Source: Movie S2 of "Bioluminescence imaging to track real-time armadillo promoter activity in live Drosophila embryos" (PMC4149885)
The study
The authors set up long-term bioluminescence microscopy of live Drosophila embryos, using a luciferase reporter (ELuc) driven by the promoter of armadillo (arm), the fly β-catenin gene, and also test drugs acting on Wnt signalling.

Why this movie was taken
It is the ionomycin treatment; the drug is known from mammals to inhibit β-catenin/TCF complex formation. An arm::ELuc embryo was soaked for 5 min in 3 mM luciferin with 10 µM ionomycin, then covered with silicon oil. Top panel: bright field. Bottom panel: bioluminescence from the reporter, in rainbow pseudocolour from violet (low, 360) to white (high, 6500 camera units). Dorsal is up and anterior left, as in the matching figure. Images every 5 min (4.5 min bioluminescence exposure); the printed clock (h:min) runs from 00:00 to 21:50. Scale bar 100 µm (from the matching figure). The file itself has no useful caption; identity comes from file order and the intensity scale.

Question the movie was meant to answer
In an ionomycin-treated embryo, when and where is arm reporter light detected, and what does the embryo look like in bright field over the same period?

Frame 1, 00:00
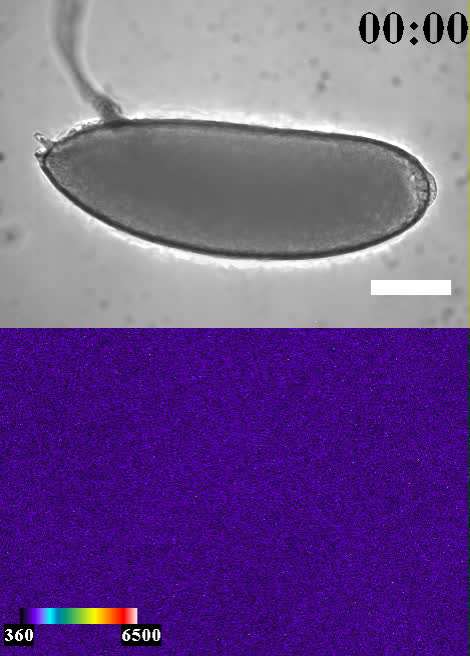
This is a whole Drosophila embryo, apparently still in its chorion: a dorsal appendage rises from the anterior dorsal side, and the micropyle marks the anterior tip. Armadillo, the fly β-catenin, links E-cadherin to α-catenin at adherens junctions. It also carries Wingless signals, because Wnt input spares it from degradation and lets it act with the TCF protein Pangolin on target genes. The reporter reads only arm promoter output. ELuc must be transcribed and translated, then supplied with luciferin, ATP and oxygen, so light shows neither where Armadillo protein sits nor how active Wnt signalling is. Ionomycin is a calcium ionophore, so besides any block of β-catenin/TCF it could disturb calcium balance throughout the embryo.

The embryo is probably a syncytial blastoderm. Dense yolk fills the interior within a paler cytoplasmic rim, and small rounded profiles sit between the rim and the shell at the posterior pole, most likely pole cells, the germ-line precursors that cellularise before the rest. No furrows, germ band or segments can be seen. Reporter light is not detectable, since the bioluminescence panel holds only camera noise with no embryo outline. Probably too little ELuc has been made yet, but limited luciferin entry through the eggshell or a drug effect would look the same.

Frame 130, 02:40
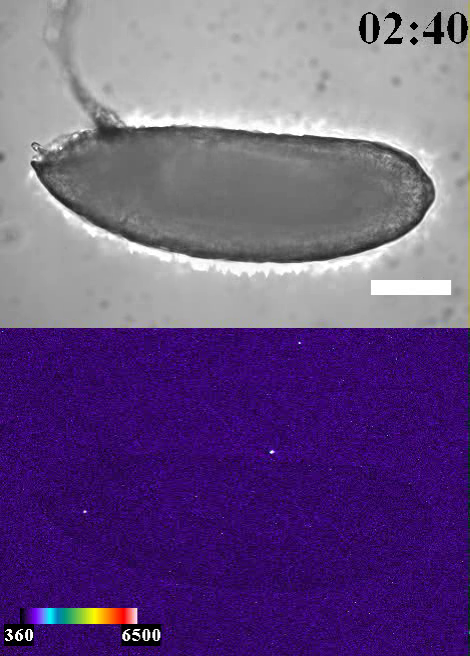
The embryo passes from syncytial blastoderm into gastrulation and germ-band extension, so ionomycin has not stopped these early movements, though how much crosses the eggshell is unknown. From about 00:20 to 01:20 a clear, radially striped layer deepens around the yolk. This is cellularisation, when membrane grows inward between cortical nuclei to make one columnar epithelium.

At 01:25 a cleft opens across the anterior third, most likely the cephalic furrow, while the posterior plate thickens and tilts dorsally. A second dorsal fold appears behind it by 01:30–01:35 and travels toward the head, nearly meeting the first by about 01:45–01:50. This fits the extending germ band pushing over the back. The first cleft fades after 02:05, leaving a pale dorsal strip whose front edge lies just behind the head. In other work, Armadillo at adherens junctions holds cells together as they fold.

A dim glow fills the embryo. It rises from 00:15, peaks near 00:55–01:00 at only about 95 camera units above background, falls to a trace by 01:35 and is gone by 02:00. Maternal ELuc simply running down would not explain the rise. Two companion embryos of the study (Movie S1, treatment not stated in the file) show a brighter glow that also starts during cellularisation, so it is probably tied to stage. Translation of maternal message, early zygotic expression, substrate supply or non-reporter light all remain possible.

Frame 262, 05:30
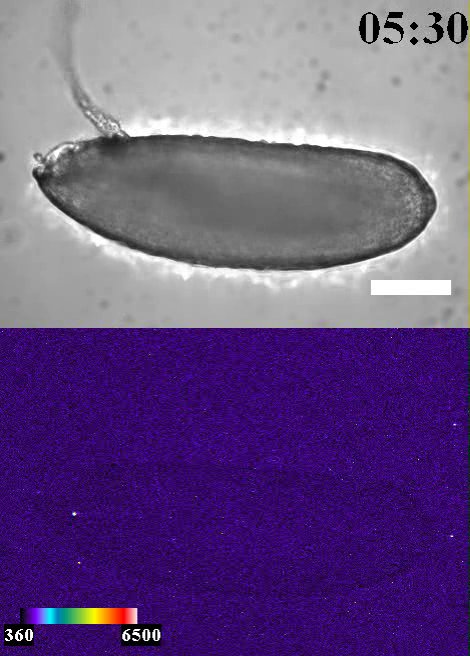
The embryo holds its extended germ band through a slow phase, with no new fold or large tissue movement. The pale strip beneath the dorsal surface keeps its front edge just behind the head, as the tail end of a germ band folded over the back would, and shifts little. The paler layer beneath the ventral surface becomes somewhat broader and more distinct, and the dark central yolk becomes narrower and better defined, mostly after 04:05. This would fit the germ band gaining cells by division and packing around the yolk. No segment grooves can be seen yet. The yolk has not dispersed and the outline has not collapsed, so there is no sign of gross breakdown.

The arm reporter stays undetectable. The embryo's margins are slightly darker than the surroundings, probably because it blocks stray background light, and the isolated bright specks do not persist between frames, so they are not expressing cells. The earlier glow has not returned. Low zygotic ELuc, poor luciferin supply and an ionomycin effect all remain possible, and darkness alone does not show that Wnt signalling is blocked.

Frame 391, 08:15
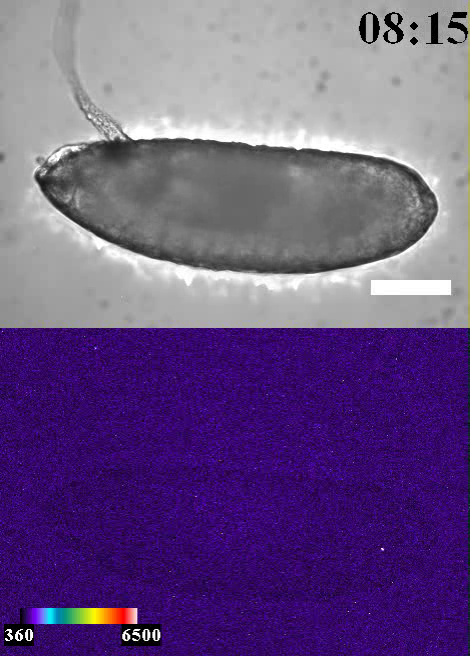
The embryo is most likely retracting its germ band. At 05:30 a pale strip of tissue lies beneath the dorsal surface above the yolk, which fits the extended germ band folded over the back. Its front edge moves posteriorly, mainly until about 06:55 and then more slowly, leaving dark yolk under the mid-dorsal surface. Faintly from about 06:40, and clearly from about 07:00, the ventral layer divides into regularly spaced blocks roughly 30 µm apart, probably segments, which are strongest near 08:00–08:15. Paler tissue now borders the yolk at both ends, possibly including midgut primordia.

In other work, Wingless signalling through Armadillo maintains segmental patterning. Visible periodicity therefore argues against severe early pathway loss, but cannot exclude partial or later inhibition.

The embryo gives a very weak local light over the dorsal mid-body. It emerges after 06:15, reaches about 25 camera units above background around 07:00–07:25 and weakens afterwards, while tissue in front of and behind it does not brighten. It sits where the yolk is being uncovered, so it could be first arm reporter output in underlying gut or covering tissue, or non-reporter light from yolk. Either way, ELuc light is far below what the scale was set to show, although tissue remodelling proceeds.

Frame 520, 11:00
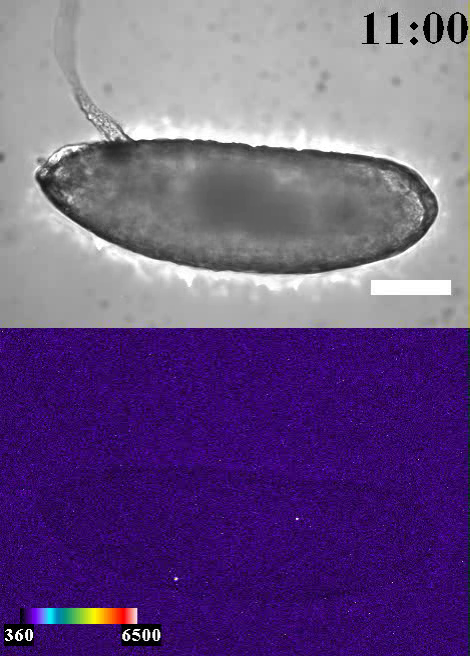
The embryo appears to be reorganising its gut and completing germ-band retraction. The yolk draws into a compact, sharper-edged mid-body mass, mostly between 08:45 and 10:05 and more slowly afterwards, as paler tissue fills in anterior and posterior to it. Probably the midgut primordia are extending around the yolk to enclose it, though no gut wall is resolved. The ventral blocks lose clarity as that layer becomes more even, which may reflect maturing or shifting tissue rather than lost segmentation. From about 10:05 a clear crescent borders the posterior tissue, perhaps fluid where the embryo has drawn away from the shell.

By timing, dorsal closure could be under way. In other work it depends on Armadillo-containing junctions, but its epidermal edges are not visible here.

The embryo loses even the weak mid-body light, which fades from about 15 camera units above background near 08:30 to almost nothing by 10:30. The rest remains a faint dark silhouette, and single-frame specks also occur outside it. Development thus continues without sustained measurable ELuc output, leaving low expression, poor luciferin entry and a drug effect unresolved.

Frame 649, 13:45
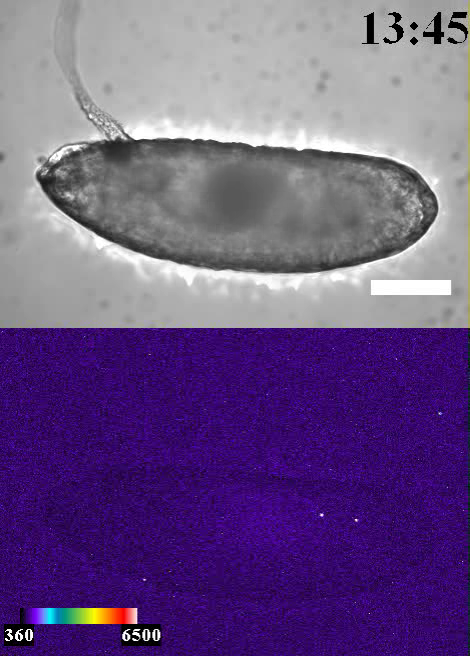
The embryo is probably enclosing its remaining yolk in the midgut. The yolk loses its posterior extension and shortens into a rounded mid-body mass, mostly between 11:00 and 12:20, then changes little. Two or three smaller dark patches are left behind it, perhaps yolk parted into separate gut regions. In other work, Wingless signalling makes the middle midgut constriction through a calcium pulse in visceral mesoderm (PMC11977022), a step ionomycin might disturb. In a companion embryo (Movie S1, treatment not stated in the file) three yolk-filled chambers are plain. Here no constriction is resolved, but the view may hide it, so pathway activity cannot be judged from this shape.

The embryo's later reporter light begins here. The very weak mid-body light returns from about 12:30–13:00, overlapping the yolk mass, and climbs slowly. At 13:35–13:40 it reaches backward into a posterior-ventral extension, which then dims again by 13:45 while the mid-body glow stays. Midgut or overlying tissue is the likeliest source, blurred by scattering. Arm-driven ELuc is probably becoming measurable despite ionomycin; improved luciferin access could also contribute, and the brief posterior light is too quick to be a cycle of expression. The sharp single-frame specks remain unrelated to expression.

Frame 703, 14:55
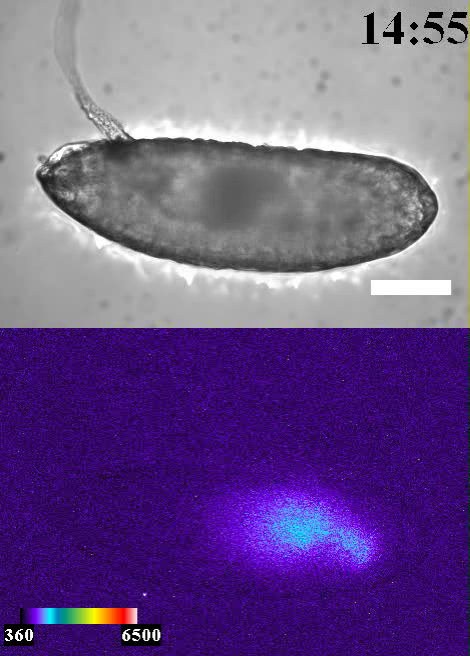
The embryo now produces clear reporter light, confirming that the faint glow at 13:45 was the start of a real signal. The mid-body glow roughly doubles by 14:30 but remains weak, at about 200 camera units above background. At 14:40 the light spreads posteriorly again, and at 14:45 a narrow posterior-ventral lobe jumps to about 600 units within one exposure. That lobe is the brightest region until 14:50. The tissue just behind the yolk then rises steeply and overtakes it by 14:55, at about 1,000 units. This order and shape suggest connected internal tissue, with the hindgut or posterior midgut end leading and the midgut following, though scattering prevents firm assignment.

Arm-driven ELuc therefore becomes measurable despite ionomycin, but its level alone says little about the drug or β-catenin/TCF activity. The lobe's jump seems fast for enzyme synthesis alone. Perhaps luciferin reached cells already holding ELuc, or ATP or oxygen supply changed. In other work arm is expressed broadly, so the dark head and outer tissues also hint at uneven substrate access.

The embryo shows no matching rearrangement in bright field, where the yolk stays compact and the body intact.

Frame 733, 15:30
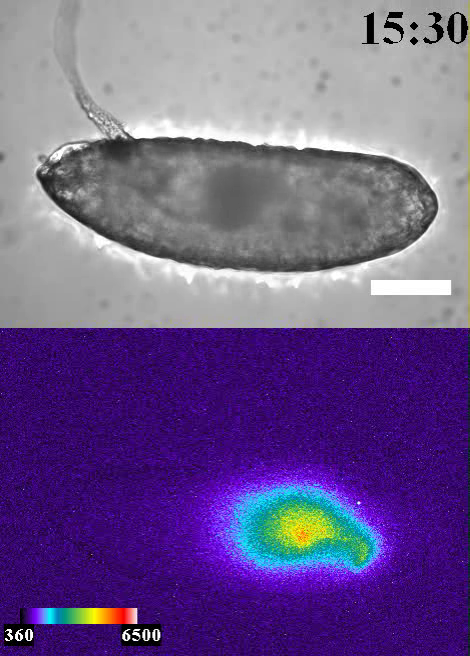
The embryo's light-producing tissue keeps brightening without changing its layout. By the intensity scale, the peak climbs from roughly 1,500–2,000 to about 4,500–5,000 camera units, and it rises in nearly every exposure. The region behind the yolk and the posterior-ventral lobe strengthen together, and neither moves. The apparent widening is therefore probably scattered light rising above background rather than new cells switching on the arm promoter.

This sustained climb weakens my earlier emphasis on a sudden jump: a brief pulse of luciferin, ATP or oxygen fits less well than continuing ELuc accumulation, progressive luciferin entry, or both. The parallel rise suggests a shared cause in connected tissue, still most plausibly the posterior midgut and its junction with the hindgut. Ionomycin is plainly not preventing reporter output here, but this does not measure β-catenin/TCF activity.

The yolk and body stay essentially unchanged, so no visible tissue rearrangement accounts for the increase. The head remains dark, whether from low ELuc or poor substrate access.

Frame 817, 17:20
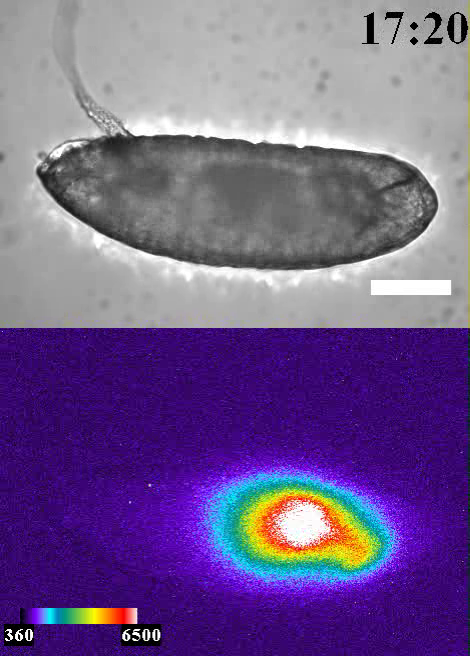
The embryo's reporter output now fluctuates rather than climbing steadily. The region behind the yolk passes the top of the intensity scale by 16:05, drops to roughly 5,500 units by 16:45, then exceeds the scale again by 17:20. The posterior-ventral lobe falls more strongly, losing about half its signal before recovering. This corrects my reading of a steady, shared rise: ELuc may still be accumulating, but such quick reversals are hard to explain by arm transcription or enzyme turnover alone. Tissue movement, which changes depth and scattering, or shifts in luciferin, oxygen or ATP are likelier.

The embryo is also moving internally. Its yolk-containing mass becomes broader and less sharply bounded, probably as the midgut reshapes or late muscle contractions begin. A dark oblique line appears near the posterior end by 16:05 and persists with small shifts. It could be a gas-filling tracheal trunk near the posterior spiracles, or a body fold. Ionomycin therefore has not visibly arrested late development, while the head stays dark.

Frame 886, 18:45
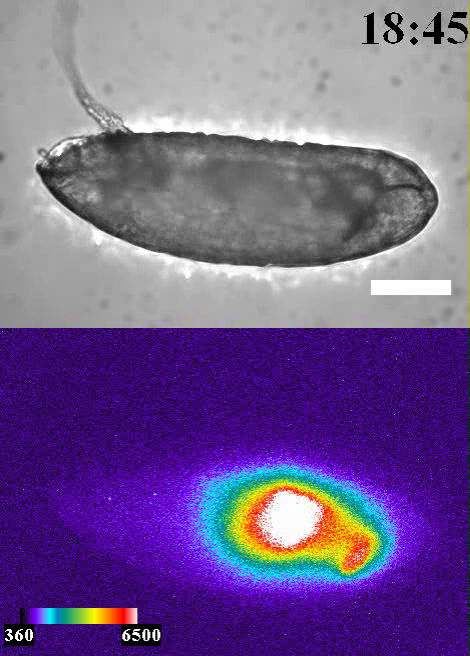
The embryo keeps moving internally, and its reporter light probably changes with that movement. The saturated area behind the yolk expands by 17:35, contracts by 17:50, expands again by 18:00, then shrinks and steadies by 18:45. Such reversals still suggest changing depth, scattering or substrate supply rather than cycles of arm transcription.

From 18:15 the posterior-ventral lobe forms its own peak, separated from the main source by dimmer tissue, while the main peak shifts slightly forward. Two gut regions bending apart would fit, as would two tissues with different ELuc content. A faint glow now traces the body toward the head, so "dark" was too absolute; it may be scattered light or weak expression there.

The yolk mass becomes patchier, and a dark oblique band sharpens posteriorly from 17:50, perhaps displaced gut contents or Malpighian tubules. The thin terminal line persists, changes angle and stays anchored near the posterior dorsal end. In other work the tracheae fill with gas just before hatching and need body-wall muscle to do so (PMC4736026). A companion embryo (Movie S1) develops the same line about two and a half hours before it hatches. A tracheal trunk near the posterior spiracle is therefore the better guess, though hindgut lumen or a fold is not excluded and no trunk can be followed forward yet.

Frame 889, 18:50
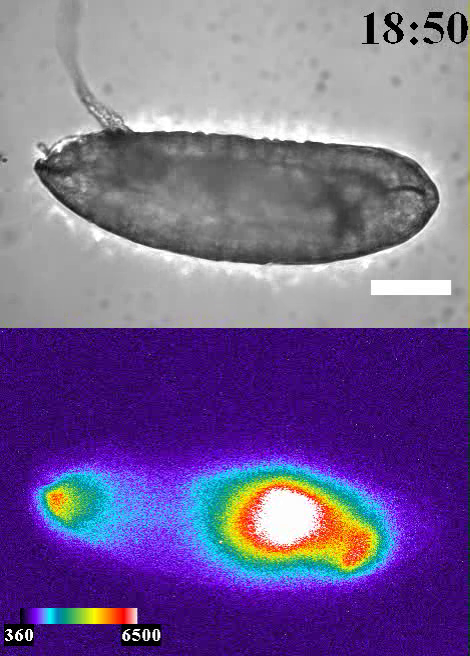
The embryo's head abruptly becomes a second light source. Within one exposure its tip rises from near background to roughly 5,000 camera units, with a weaker halo that follows the head outline and fades back along the body. The source behind the yolk and its posterior-ventral lobe barely change, so the cause is local to the head. New arm transcription and ELuc synthesis could hardly produce such a step. More likely, head tissue already held ELuc and suddenly gained luciferin or oxygen, which strengthens my earlier suspicion that the dark head reflected poor substrate access rather than absent expression.

The embryo's outline stays almost the same, but inside it the dark posterior band changes shape, and a thin dark line can now be followed forward from the terminal line beneath the dorsal surface, as a tracheal trunk should run. Late muscle movement may have stressed or opened the shell near the micropyle, or the mouth may have taken in fluid, but neither a tear nor swallowing is visible. A head movement exposing a buried source is also possible. Whether the new signal lasts is not yet known.

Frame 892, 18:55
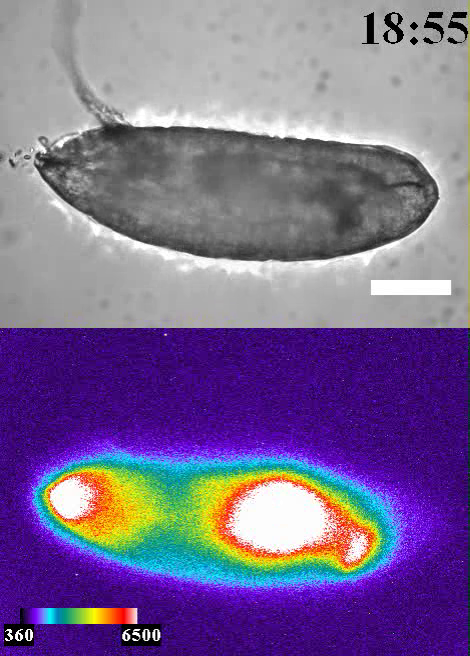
The embryo's light surge is spreading from the head into the body, so the new anterior source was not a one-exposure flash. The head now exceeds the intensity scale and its signal extends far back, joining the two sources through mid-body tissue that was nearly dark. The region behind the yolk also enlarges its saturated area and the posterior-ventral lobe passes the scale. Scattered light may explain much of the bridge, but hardly the brightening of the distant lobe, so a body-wide supply change is likely.

A cluster of droplet-like particles now lies just outside the anterior tip, where only a speck lay before. This strengthens the idea that the shell has opened near the micropyle, probably leaking fluid into the oil, although no tear is visible. Oxygen or luciferin could then reach ELuc already made, faster than the arm promoter could supply more. Elapsed time would suit a near-hatching embryo, but pressure or damage could also cause leakage. The body remains intact.

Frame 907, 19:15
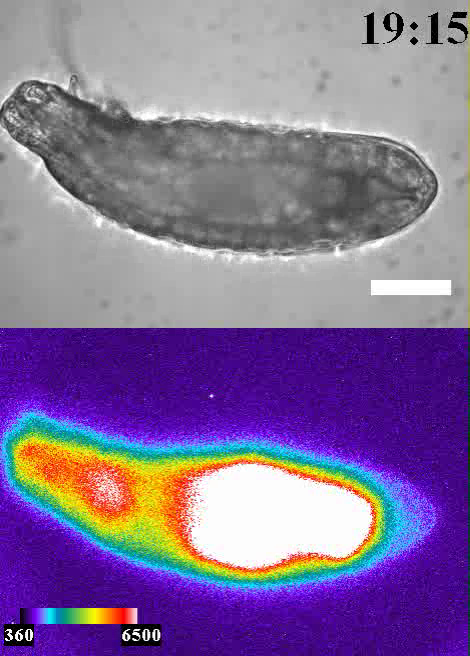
The embryo is hatching as a first-instar larva, pushing its head through the anterior eggshell. The head protrudes by 19:00, widens into a blunt bulge by 19:10, then stretches out and bends dorsally by 19:15, while most of the body stays inside the shell. Such shape changes suggest body-wall muscle contractions. They make opening during hatching likelier than accidental leakage at 18:55, and show that ionomycin at this dose did not prevent completion of embryogenesis. As the body turns, two dark lines converge at the posterior end by 19:15, as paired tracheal trunks would at the spiracles.

The reporter light redistributes. The head's peak falls from above the scale to around 6,000 units, partly because movement smears it across a long exposure, and a second anterior peak emerges behind the head, possibly in foregut or associated glands. Meanwhile, the posterior sources merge into one saturated area, hiding their true levels. A companion embryo in Movie S1 also lights its head shortly before emerging, so this surge goes with hatching and is not special to this embryo. It fits luciferin or oxygen reaching stored ELuc through the opening shell, although tissue shifts also contribute; it need not mean a surge in arm transcription.

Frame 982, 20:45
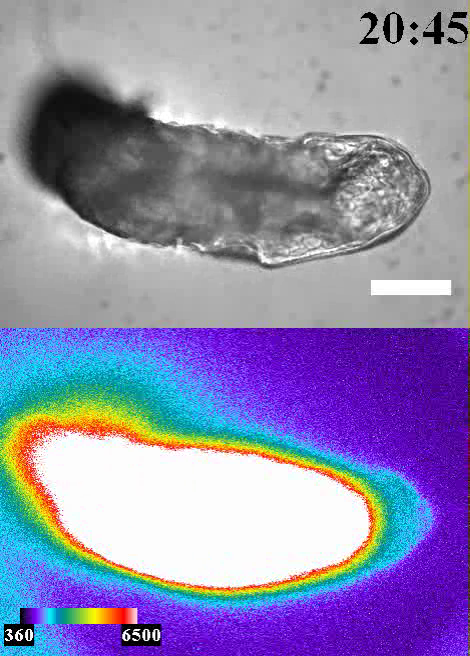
The larva works its way out of the eggshell, slowly at first and then in a late surge. Until about 20:00 its head repeatedly extends and draws back while the rear stays in place. This fits peristaltic body-wall contractions, so nerve and muscle still function after ionomycin. From 20:10 the front twice rises out of focus and returns, being sharp again at 20:20 and 20:30–20:35. Between 20:35 and 20:45 the rear pulls forward, leaving a clear, buckled posterior shell, and much of the body bunches into a dark mass at the opening. Exit is not yet complete.

Reporter light first strengthens in the source behind the head, then merges with the posterior source by 20:15, and by 20:45 nearly the whole body exceeds the scale. Saturation, movement and out-of-focus light hide which tissues express ELuc. Stored ELuc gaining oxygen, with muscle mixing internal luciferin, probably contributes alongside continued arm expression. Fresh luciferin entry, which I suggested earlier, is less likely because oil replaced the soaking solution, although residual fluid could remain.

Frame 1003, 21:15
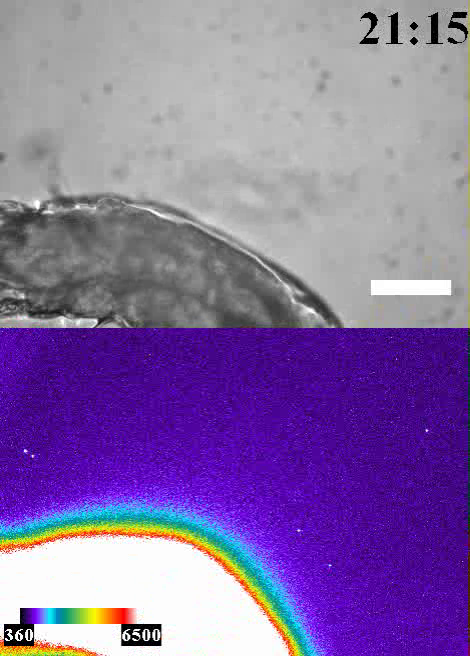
The larva is still working against its eggshell and now drags the shell along. By 20:50–20:55 its rear sits farther back in the shell, leaving only a small clear posterior cap, while its front extends out of view and the shell with its dorsal appendage has shifted ventrally. The late surge at 20:45 was therefore partly reversed, probably because the body relaxed or slipped back between peristaltic contractions. After small shifts until 21:05, the larva abruptly moves and bends by 21:10 into a broad arch that runs out of view at both ends, leaving only residue where the egg lay. Coordinated contraction of body-wall muscle on one side would produce such a bend, so neuromuscular function probably persists after ionomycin. A thin layer follows the outer curve, and at 21:15 a blurred stalk like a dorsal appendage rises from it, so the layer is most likely retained eggshell and release is incomplete.

The visible body remains above the reporter scale, so ELuc, luciferin, ATP and oxygen are still jointly available through much of it. The light at 21:10 still largely traces the earlier posture, because the long exposure averages movement. With no intensity readable above saturation, the shape changes report larval motion, not changes in arm promoter activity.

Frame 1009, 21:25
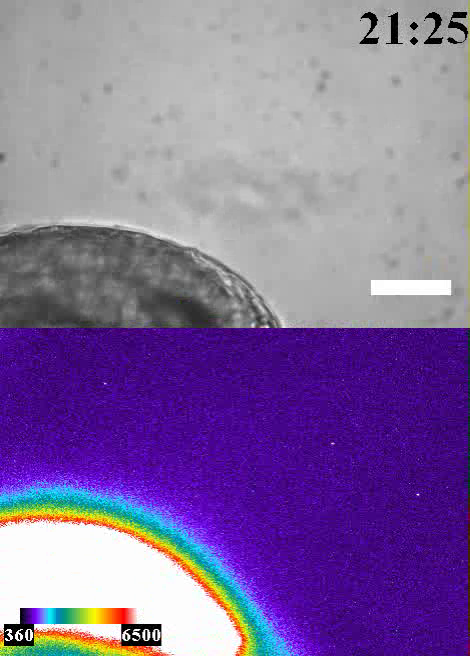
The larva keeps bending strongly and shifts with its eggshell. At 21:20 the thin layer along the outer curve stands slightly off the body and the slender stalk beside it is sharper, which supports reading both as retained eggshell with a dorsal appendage. By 21:25 the stalk is out of view and the curve has moved further ventrally, with a smooth, rounded surface and fine folds on one flank that may be crumpled shell or compressed cuticle. The larva could have slid past part of the shell or rolled and carried it along; this view cannot separate the two, so full release remains unproven.

Muscle-driven movement evidently continues. The saturated reporter light at 21:25 forms a band ending within view and lying above the bright-field body, showing that the larva changed position around the long exposure. The dimmer region beneath the band therefore cannot be read as tissue losing ELuc or arm promoter activity.

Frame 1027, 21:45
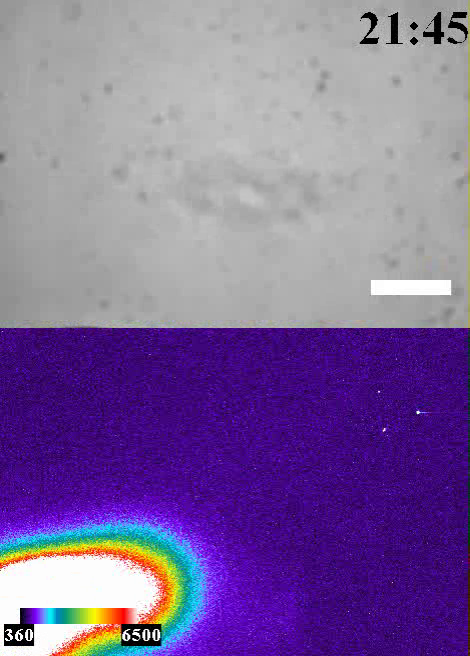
The larva draws its body back inside part of the eggshell and then moves almost entirely out of view. At 21:30–21:35 a thin outer layer separates from the body along the curve. By 21:40 the body tapers to a blunt end within this layer, leaving a wrinkled, mostly empty pocket beyond it. The covering is therefore retained shell, and the fine folds seen at 21:25 were more likely crumpled shell than cuticle. By 21:45 only a sliver of dark material remains. Because the shell has gone too, the larva probably dragged it along by body-wall contraction, so full hatching is still unproven.

The reporter light stays saturated in a narrower band that ends further back. It lingers where bright field shows no body, so most of the exposure probably preceded the departure. ELuc is still active after ionomycin, but the band's retreat reports movement, not falling arm promoter output.

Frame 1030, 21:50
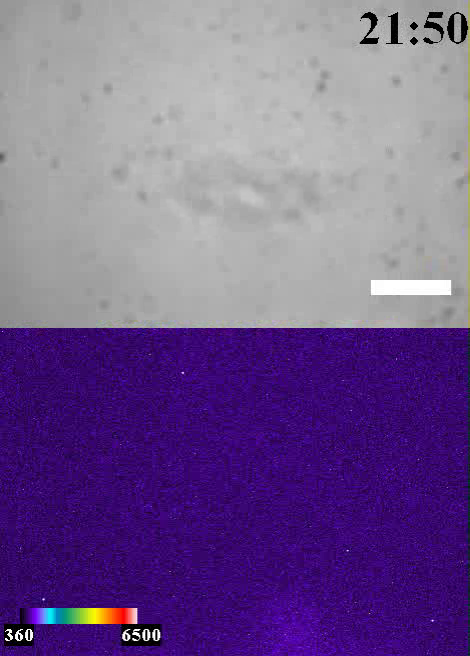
The larva has left the field completely, so its active movement continues to the end of the recording. The last dark sliver of body or shell is gone from bright field, and the saturated band has dropped to background within one exposure. Loss of ELuc, or of arm promoter output, could hardly make a signal that strong disappear so fast and so completely; departure explains it.

A very faint, diffuse glow remains at the ventral edge of the field, where bright field shows no body. It is probably scattered light from the larva just out of view, or a trace of its passage during the exposure. The residue where the embryo lay gives no detectable light, which fits luminescence needing ELuc and ATP inside living tissue.

Ionomycin at this dose thus prevented neither reporter light nor a mobile larva, though full release from the shell was never seen. The light came late, however: about 13.5 hours after the cephalic furrow to reach 1,000 units above background, against about 6.5 hours in the two embryos of Movie S1, which hatched after a similar time. If those were untreated, ionomycin may have delayed arm output, but luciferin loading could differ too.

